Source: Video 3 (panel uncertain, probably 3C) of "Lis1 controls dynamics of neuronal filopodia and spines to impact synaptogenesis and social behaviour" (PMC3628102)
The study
The authors use mice lacking one copy of Lis1, a gene known for its role in neuronal migration, to ask what it does in neurons that have finished migrating. They image dendritic protrusions (filopodia and spines) in the living brain and in culture, and test social behaviour.

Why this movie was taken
It belongs to a fluorescence recovery after photobleaching (FRAP) set. Dissociated mouse hippocampal neurons, infected with AAV2 carrying GFP-actin, were imaged at about 12-14 days in vitro at 37°C. Brightness reports GFP-actin. Protrusions, mostly spines, were bleached with a 488 nm laser; three images were taken before bleaching, then one every 0.5 s for 180 s. Single greyscale panel, no printed clock or scale bar. The set covers Lis1+/+, Lis1+/- and Lis1+/- neurons given Rho kinase inhibitors (HA1077 and Y27632, 10 µM each, 1 h). File order suggests the inhibitor-treated Lis1+/- neuron, but the file carries no label, so the condition is unsure.

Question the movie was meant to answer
How does GFP-actin fluorescence in a dendritic protrusion behave over time after bleaching?

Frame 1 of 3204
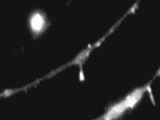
This hippocampal dendrite concentrates its actin in a protrusion it sends out, of the kind on which excitatory synapses form at this age in culture. The dendrite crossing the field carries one long spine-like protrusion, its thin neck rising from a local swelling of the shaft and ending in a club-shaped head. GFP-actin is much brighter in that head than in the thicker shaft, so actin is concentrated there, most likely as filaments; the head is close to the recording's brightness ceiling, so its true level may be higher. A neighbouring, brighter process bears a straight, headless protrusion resembling a filopodium. The intense oval body away from the dendrite cannot be identified from this frame.

In spines generally, filaments treadmill: subunits add at barbed ends, mostly near the membrane, and leave older ends with help from cofilin, while free actin exchanges with the shaft through the neck. Bleaching darkens the GFP-actin already in place, so returning signal would report unbleached monomers diffusing in and replacing subunits in filaments; a persistent deficit would suggest a stable pool. Rho kinase can slow turnover through LIM kinase, which inhibits cofilin, hence the interest in inhibiting it in Lis1+/- neurons, if this is that condition.

The central spine head is still bright, consistent with the pre-bleach state, and it is probably the target.

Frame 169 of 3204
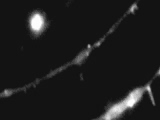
The spine has lost nearly all its fluorescent actin to the bleach, delivered between frames 29 and 57, and has begun a small refill. The spine itself probably remains: a faint signal reappears where the head was, and the neighbouring filopodium-like protrusion stays bright, so this was a local bleach rather than general fading.

The swelling at the spine's base also dimmed, then largely regained its signal by frame 85. Such quick return fits mobile GFP-actin, mostly monomer, spreading along the open shaft, although a brief focus shift could contribute.

The head becomes faintly visible over the same period but then gains little through frame 169. The early return is probably free actin diffusing through the neck, perhaps with some incorporation at barbed ends. Most of the missing signal presumably belongs to bleached subunits still held in filaments, awaiting replacement by treadmilling. It is too early to call that pool stable.

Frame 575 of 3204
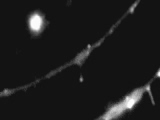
The spine is rebuilding its fluorescent actin store by slow exchange, first at the outer end of its head. From about frame 304 a faint wisp there becomes a compact bright spot, rising from about a sixth to nearly half of the pre-bleach peak, while the inner part of the former club and the neck stay almost dark. Return at the outer end fits new subunits joining barbed ends near the tip membrane, although a head that has shrunk toward its tip would look similar.

The head now outshines the thicker shaft swelling at its base. Free actin equilibrating through the neck should leave so small a compartment dimmer than the shaft, so unbleached subunits are probably being incorporated into filaments there, replacing bleached ones as treadmilling proceeds. The stalled refill noted at frame 169 was therefore a slow phase, not a plateau, and at least part of the filament pool is turning over.

The unbleached filopodium-like protrusion keeps its length but loses over a third of its signal, and the shaft arms dim too, so a general gain in brightness does not explain the recovery. The head still looks smaller and dimmer than before the bleach, so replacement is incomplete.

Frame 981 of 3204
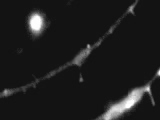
The bleached spine has stopped gaining fluorescent actin for now, and its head gives some back. The head's signal peaks around frames 640 to 710 at about half of its pre-bleach level, then falls by about a quarter and stays there, changing from a compact spot to a small triangle by frame 981. The swelling at its base keeps its brightness meanwhile, so general imaging bleaching does not explain the loss; the head's filament network may be shrinking or remodelling, or the head may be tilting out of focus. This does not yet show a stable pool. The faint neck gives no sign of a large inflow.

Elsewhere, the same dendrite reshapes its protrusions. On the distal shaft beyond the spine, an actin-rich swelling that bore only a short stub at the start has a distinct pointed spur by about frame 710, which changes little through frame 981; filament assembly at its tip could push it out, but a stub swinging into focus would look alike. A fine thread also appears on the opposite arm by frame 961, too briefly to call stable. In the brighter neighbour, the actin-dense patch elongates and a shoulder bulges at the edge, while its filopodium-like protrusion keeps its length. Actin therefore remains dynamic outside the bleached spine.

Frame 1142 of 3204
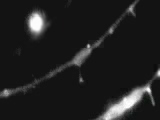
The bleached spine pauses in its recovery: its head keeps roughly the same GFP-actin signal, near two fifths of the pre-bleach peak, and the same small triangular shape. Subunit gain and loss are probably near balance in the head for now. The basal swelling, shaft arms and neighbouring process brighten over the same period, so a focus change is likely, and the head does not share in it. About 35 to 60 s have passed since the bleach, depending on how playback maps onto the recording. A deficit this large could mean slowly replaced filaments, a head that now holds less actin, or a head lying out of focus. The neck becomes traceable from shaft to head by frame 1142, confirming that the spine is still attached; better focus or slightly more actin there could explain this.

The brighter neighbour redistributes its actin: its compact dense patch spreads along the process, the earlier shoulder flattens, and a small knob appears at that edge from about frame 1035. Filaments are probably disassembling and reassembling locally, although movement of the process in depth could contribute. Its filopodium-like protrusion keeps its length.

On the bleached spine's dendrite, the distal spur persists, while the fine thread fades to a trace even as the shaft brightens, so it has either shortened or moved out of focus.

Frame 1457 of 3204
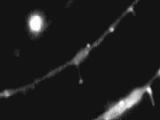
The bleached spine makes no net gain, while its head reshapes from a small triangle into a rounded knob with about the same GFP-actin signal. The head also sits slightly farther from the shaft by frame 1457, by up to a tenth of the spine's length, and the neck between them stays thin but traceable. The neck may be lengthening by filament assembly, or the spine may be swinging into the image plane. Filaments in the head are probably still being rearranged as subunit gain and loss stay near balance. The basal swelling, neighbouring process and oval body dim toward the end, so a focus change may hide a slow continued gain.

In the brighter neighbour, the knob seen earlier shifts gradually along the process, away from the filopodium-like protrusion, and becomes a discrete actin-rich spot as the actin around it dims. It could be a moving actin patch, a spine-like protrusion seen from above, or filaments assembling in successive places. The protrusion keeps its length.

On the bleached spine's dendrite, the fine thread returns at about frame 1183 and is lost again by frame 1457, so it is probably a thin process passing in and out of focus. The distal spur shortens and fades, while a bead on the shaft between it and the spine becomes more compact and brighter.

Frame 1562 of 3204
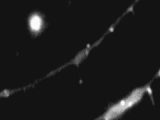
The bleached spine makes no further net recovery: its head loses some GFP-actin signal and looks smaller, with the decline gradual through frame 1562. This probably isn't filament loss specific to the spine, because the dendritic shaft and its basal swelling dim over the same period and the shaft's thinner arm nearly fades out. Repeated imaging bleaching or a slight focus change would lower the signal everywhere and could mask continued slow exchange in the head. The neck fades to a trace, but given the general dimming this is more likely a loss of detectability than a break.

The compact actin foci hold up better than the shaft between them: the bead farther along the dendrite and the small knob beside the basal swelling stay distinct, as expected if they are filament-rich. In the brighter neighbour, a second actin-rich spot becomes distinct beside the first by frame 1475 and persists, probably local filament assembly or clustering, while its filopodium-like protrusion keeps its length.

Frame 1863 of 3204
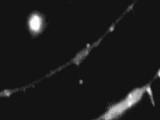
The bleached spine begins to regain GFP-actin. Its head dims slightly to about frame 1700 as the whole field dims, then recovers to a compact, round spot by frame 1863, about a third brighter than at frame 1562. The basal swelling also dims and returns, but only to about its level at frame 1562, so a focus change explains the shared dip and not all of the head's gain. Unbleached subunits are probably still entering filaments in the head. The field's recovery also shows that imaging bleaching alone cannot explain the earlier decline. The neck remains barely detectable.

In the brighter neighbour, the first actin-rich spot leaves its place between frames 1585 and 1610, and a similar spot appears beside the second, nearer the filopodium-like protrusion. It then holds position while dimming. This reverses the earlier drift, and nothing bridges the two positions, so it could be a motile patch, a spine-like protrusion swinging over the process, or one focus replacing another.

The filopodium-like protrusion keeps roughly its length, but its actin spreads from the compact basal patch along the shaft, probably through filament assembly or redistribution from that patch.

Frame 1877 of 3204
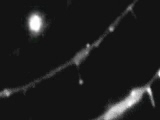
The bleached spine is still connected to its dendrite, and its neck becomes traceable again from the basal swelling to the round head, which brightens only slightly. This interval covers about one recorded image, too short to show filament exchange. The thin shaft arms, neck and distal spur all become clearer together between frames 1870 and 1877, so a shared focus change or a video-compression refresh explains this better than a burst of actin entering the spine. It supports the earlier view that the neck had become undetectable rather than broken. The distal spur is again a thin, fairly long thread, so its fading by frame 1457 need not have meant filament loss.

In the brighter neighbour, the actin-rich spot nearer the filopodium-like protrusion now sits farther along the process, in a shoulder at its edge, while the other spot stays put. Local actin rearrangement or a swinging protrusion could explain this, but the jump coincides with the field-wide change, so its timing and speed are unreliable. The filopodium-like protrusion keeps its length.

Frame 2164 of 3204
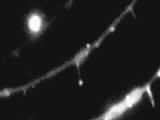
The bleached spine resumes its recovery. Its head rises from about two fifths to two thirds of its pre-bleach peak by frame 2164, above any earlier level, and its total signal roughly doubles. The shaft and neighbouring process brighten by about a third to two fifths over the same period, so better focus accounts for part of this, but the head outpaces them. Unbleached GFP-actin is therefore probably still replacing bleached subunits in head filaments, and the earlier pause was not the end of exchange. The neck gains most of all: its part next to the shaft brightens first and widens into a tapered base, as expected if actin accumulates there, although the spine moving into the focal plane would help. The head also lies slightly farther from the shaft.

The brighter neighbour gathers its actin into one dense region. After a brief shift toward the filopodium-like protrusion at frame 1973, the edge spot moves steadily back along the process, the shoulder flattens, and by frame 2164 the spot merges with the other one. A motile actin patch or local filament assembly between the foci fits, although overlap in depth could mimic merging. The filopodium-like protrusion keeps its length.

A faint thread now appears on both sides of the oval body, which may therefore be a swelling on, or lie against, a fine neurite.

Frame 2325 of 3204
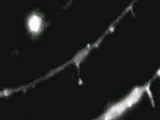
The bleached spine keeps its actin while its surroundings dim. Its head holds about two thirds of its pre-bleach peak as the basal swelling, shaft arms and neighbouring process lose roughly a tenth or more, and the neck continues to brighten. Relative to the shaft, the spine is therefore still gaining GFP-actin slowly, most plainly in the neck, where the bright tapered base extends outward. The small head changes from a rounded knob to a triangle by frame 2325, which could be filament rearrangement or an effect of focus on so small an outline.

In the brighter neighbour, the gathering of actin into one dense region does not last. The combined patch spreads and fades by frame 2191. By frame 2218, an actin-rich spot sits in a shoulder nearer the filopodium-like protrusion and remains there, while the other focus holds its place. No signal is seen travelling between the two sites. This repeated return resembles the earlier shifts, favouring a swinging protrusion or recurrent local assembly over a patch moving steadily one way, though focus changes could contribute. The filopodium-like protrusion keeps its length throughout, so this remodelling does not visibly extend it.

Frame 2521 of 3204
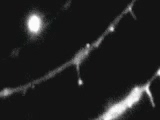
The bleached spine is still gaining GFP-actin. Its head rises from about two thirds to three quarters of its pre-bleach peak and fills out again from the small triangle, so its total signal grows by about two fifths while the basal swelling changes little. The neck brightens too, its signal reaching farther from the shaft toward the head. More than a minute after the bleach, gain this slow is probably replacement of bleached subunits in filaments that exchange slowly, together with some regrowth of the head; brightness by eye cannot separate these. In other spines, one actin pool turns over with a time constant under a minute and a stable pool over about 17 minutes (PMC4122166). A sharper image at frame 2521 adds to the last step.

The brighter neighbour pauses its remodelling: the edge focus and the shoulder near the filopodium-like protrusion both stay in place. The focus blends into its surroundings by frame 2521 as the whole process brightens, so this need not mean filament loss. The filopodium-like protrusion and the distal spur roughly keep their lengths, suggesting that assembly and disassembly are near balance there too.

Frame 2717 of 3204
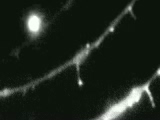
The bleached spine continues its slow recovery. Its head rises from about three quarters to more than four fifths of its pre-bleach peak, and its total signal grows by roughly a quarter, while the basal swelling brightens only slightly. The neck also brightens and is continuous with that swelling. Unbleached actin is therefore probably still accumulating in filaments of both parts. The head broadens a little as it tapers from a knob toward a triangle, but it remains much smaller than the original club. The distal spur and the shaft's actin-rich bead persist, so these structures outlast the faster remodelling next door.

In the brighter neighbour, the actin-rich edge broadens toward the filopodium-like protrusion: a low bulge forms beside the existing edge focus from about frame 2619 and remains. Local filament assembly probably pushes or fills this edge, but a small protrusion tilting into focus would look similar. The filopodium-like protrusion again keeps its length.

The fine thread on both sides of the oval body reappears at frame 2717, supporting an underlying neurite; its abrupt return coincides with a field-wide image change, so it need not be growth.

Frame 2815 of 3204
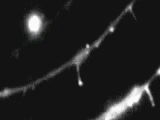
The bleached spine pauses in its gain of GFP-actin, its head holding near nine tenths of the pre-bleach peak but with a smaller outline, so it still holds less signal in total. The head rounds up from the small triangle at similar brightness, and its neck remains joined to the basal swelling. Continued subunit exchange could be hidden here: once unbleached GFP-actin leaves a filament about as fast as it joins, turnover no longer changes the signal, so a steady level does not mean the actin has stopped moving.

The neighbouring process also pauses. The low bulge beside its edge focus persists, so it was more than a momentary extension, and the filopodium-like protrusion keeps its length and slight curve.

On the bleached spine's dendrite, the bead, small knob and distal spur hold their places. Two short stubs on the opposite arm also persist and look crisper by frame 2815, perhaps small protrusions maintained by local filaments. Their sharpening coincides with a field-wide image change, as does the fading thread near the oval body, so neither shows growth or retraction.

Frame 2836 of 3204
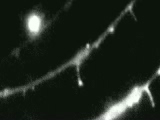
The bleached spine holds its GFP-actin level, with no clear gain or loss. This interval covers only about a second, too short for slow filament exchange to show. The head tapers slightly into the neck again at similar brightness, but this appears together with an abrupt field-wide image change, probably a video refresh. The earlier knob-to-triangle switches are therefore weak evidence for filament rearrangement.

The neck remains continuous with the basal swelling. The bead, small knob, distal spur and two short stubs also persist, so these probably are real, maintained structures even though their sharpness varies. In the brighter neighbour, the actin-rich edge and the filopodium-like protrusion hold their shape and length.

The faint process returns on both sides of the oval body, more continuous than before, which again supports a dim neurite there; its sudden return reflects detectability, not growth.

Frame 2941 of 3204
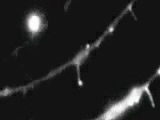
The bleached spine stays in steady state: its small, rounded head neither gains nor loses GFP-actin clearly, and its neck remains joined to the basal swelling. If playback spans the 180 s evenly, this interval covers about six seconds. In other spines, free GFP-sized proteins usually cross the neck in about a second or less. Monomer supply is therefore unlikely to be what holds the head at its plateau, and any remaining replacement is probably limited by how slowly bleached subunits leave filaments.

The small knob, bead and distal spur persist. One of the two short stubs on the opposite arm blurs, returns and blurs again, so its loss by frame 2941 is probably one of detectability rather than retraction. The same holds for the faint neurite near the oval body, which breaks into fragments as the image is refreshed. In the brighter neighbour, the actin-rich edge and filopodium-like protrusion keep their form, with no further outgrowth.

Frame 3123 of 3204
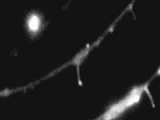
The bleached spine reaches its fullest recovery and then dims with its surroundings. At about frame 3050 its head stands near nine tenths of the pre-bleach peak and the neck is about as bright as before the bleach, while the head's smaller outline leaves its total signal near three quarters. Most of the spine's fluorescent actin has therefore been restored, though the brightness ceiling before the bleach and a slightly brighter field flatter these values. By frame 3123 the head dims and tapers, but the shaft, bead and neighbouring process dim too, so a shared focus or illumination change explains this better than actin leaving the spine. The head still outshines the shaft through an intact neck, as expected if replaced GFP-actin is retained in filaments. The remaining deficit could be slowly exchanging actin or a smaller head.

In the brighter neighbour, the notch between the edge focus and the low bulge fills in by about frame 3032, leaving one smooth, angular shoulder. Its dense actin stays bright as the surrounding process dims, so filaments are probably concentrated there, although focus could blur two foci together. The filopodium-like protrusion keeps its length.

A faint thread briefly links the oval body toward the short neurite segment beyond it, strengthening the case for one dim process running past or through that body.

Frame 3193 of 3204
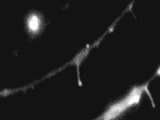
The bleached spine shows no further gain in GFP-actin over these last few seconds. The head dims slightly by frame 3193, as do the shaft and the distal spur, so this says nothing specific about actin loss from the spine. Neck and head keep their form.

In the brighter neighbour, the angular shoulder and its dense actin spot stay in place while the process beside them dims a little. This fits a locally retained filament store better than freely diffusing actin, and the filopodium-like protrusion keeps its length.

Across the whole movie, the spine shows a small early return, a rise to about half of its pre-bleach peak by frames 640 to 710, a partial fall and pause to about frame 1700, then a second, longer rise to about nine tenths at frame 3050. The second rise outpaced the shaft, so most of the spine's actin probably turned over or was newly assembled, while the head became smaller and the spine longer. Without a confirmed condition, this one spine cannot show an effect of Lis1 loss or Rho kinase inhibition.

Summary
Spines hold actin mainly as filaments, which in other work exchange subunits with free actin entering through the neck. This spine began with a bright, club-shaped GFP-actin head (frame 1), and bleaching between frames 43 and 49 removed nearly all of its signal. A faint signal returned first, probably mostly free actin. From about frame 304 the outer end of the head brightened beyond the shaft, implying incorporation into filaments, and reached about half of its pre-bleach peak at frames 640-710. It lost about a quarter of that, paused, and dipped with the whole field around frame 1700. It then rose again, faster than the shaft, to about two thirds at frame 2164 and nine tenths at about frame 3050, before the whole field dimmed. The neck refilled from its shaft side late (frames 2000-3050). Times are uncertain: images are held for about 15 frames early and up to 24 later. Frame 710 is about 22 s after the bleach if playback runs in real time at 30 frames per second, or 37 s if the file spans 180 s evenly; frame 3050 is about 100 or 169 s.

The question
GFP-actin returned in two main phases, separated by a partial fall and pause, after a small early return. At its best (about frame 3050) the head regained about 90% of its peak brightness and three quarters of its total signal, and the neck about all of its signal. These are upper estimates, because the head was at the brightness ceiling before the bleach and the shaft was then about a tenth brighter than at the start; divided by the shaft swelling, total head signal is about two thirds. Most of the actin therefore probably exchanges within the recording, and the rest is slow, absent or accounted for by a smaller head. In other cultured spines the recovering fraction averaged 0.78 but varied widely (PMC4736993). Another spine of the same set, also unlabelled, recovered more steadily, to about two thirds of its peak by frame 601 and all of it by about frame 1800. Focus swings prevent a reliable rate here. One spine whose condition is unconfirmed, and which could be the untreated Lis1+/- neuron, cannot reveal an effect of Lis1 or Rho kinase inhibition.

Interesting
1. The bleached spine changed shape: its tip ended about a quarter to a third of its original length farther from the shaft, mostly between frames 1142 and 2164, with a smaller head and an actin-filled neck. I am fairly sure of the change, unsure of its cause: filament assembly, tilt or laser damage. Bleaching itself often alters spines; 9 of 12 heads enlarged in one study (PMC4122166), whereas this one shrank. Test with a membrane marker, z-stacks and mock-bleached spines.

2. Actin came back first at the outer end of the head (frames 304-700), while the inner part of the former club and the neck stayed dark. Assembly at barbed ends near the tip would do this, but so would a head that shrank toward its tip. My confidence in the pattern is good, in the mechanism moderate. Test with a volume marker and photoactivatable actin.

3. The neighbouring process shifted actin foci along its edge, sometimes within a single image (frames 1585-1610), ending in one angular shoulder, while its filopodium-like protrusion kept its length. This could be recurrent local assembly or a swinging protrusion. My confidence in the mechanism is low. Test with faster z-stacks and a membrane marker.

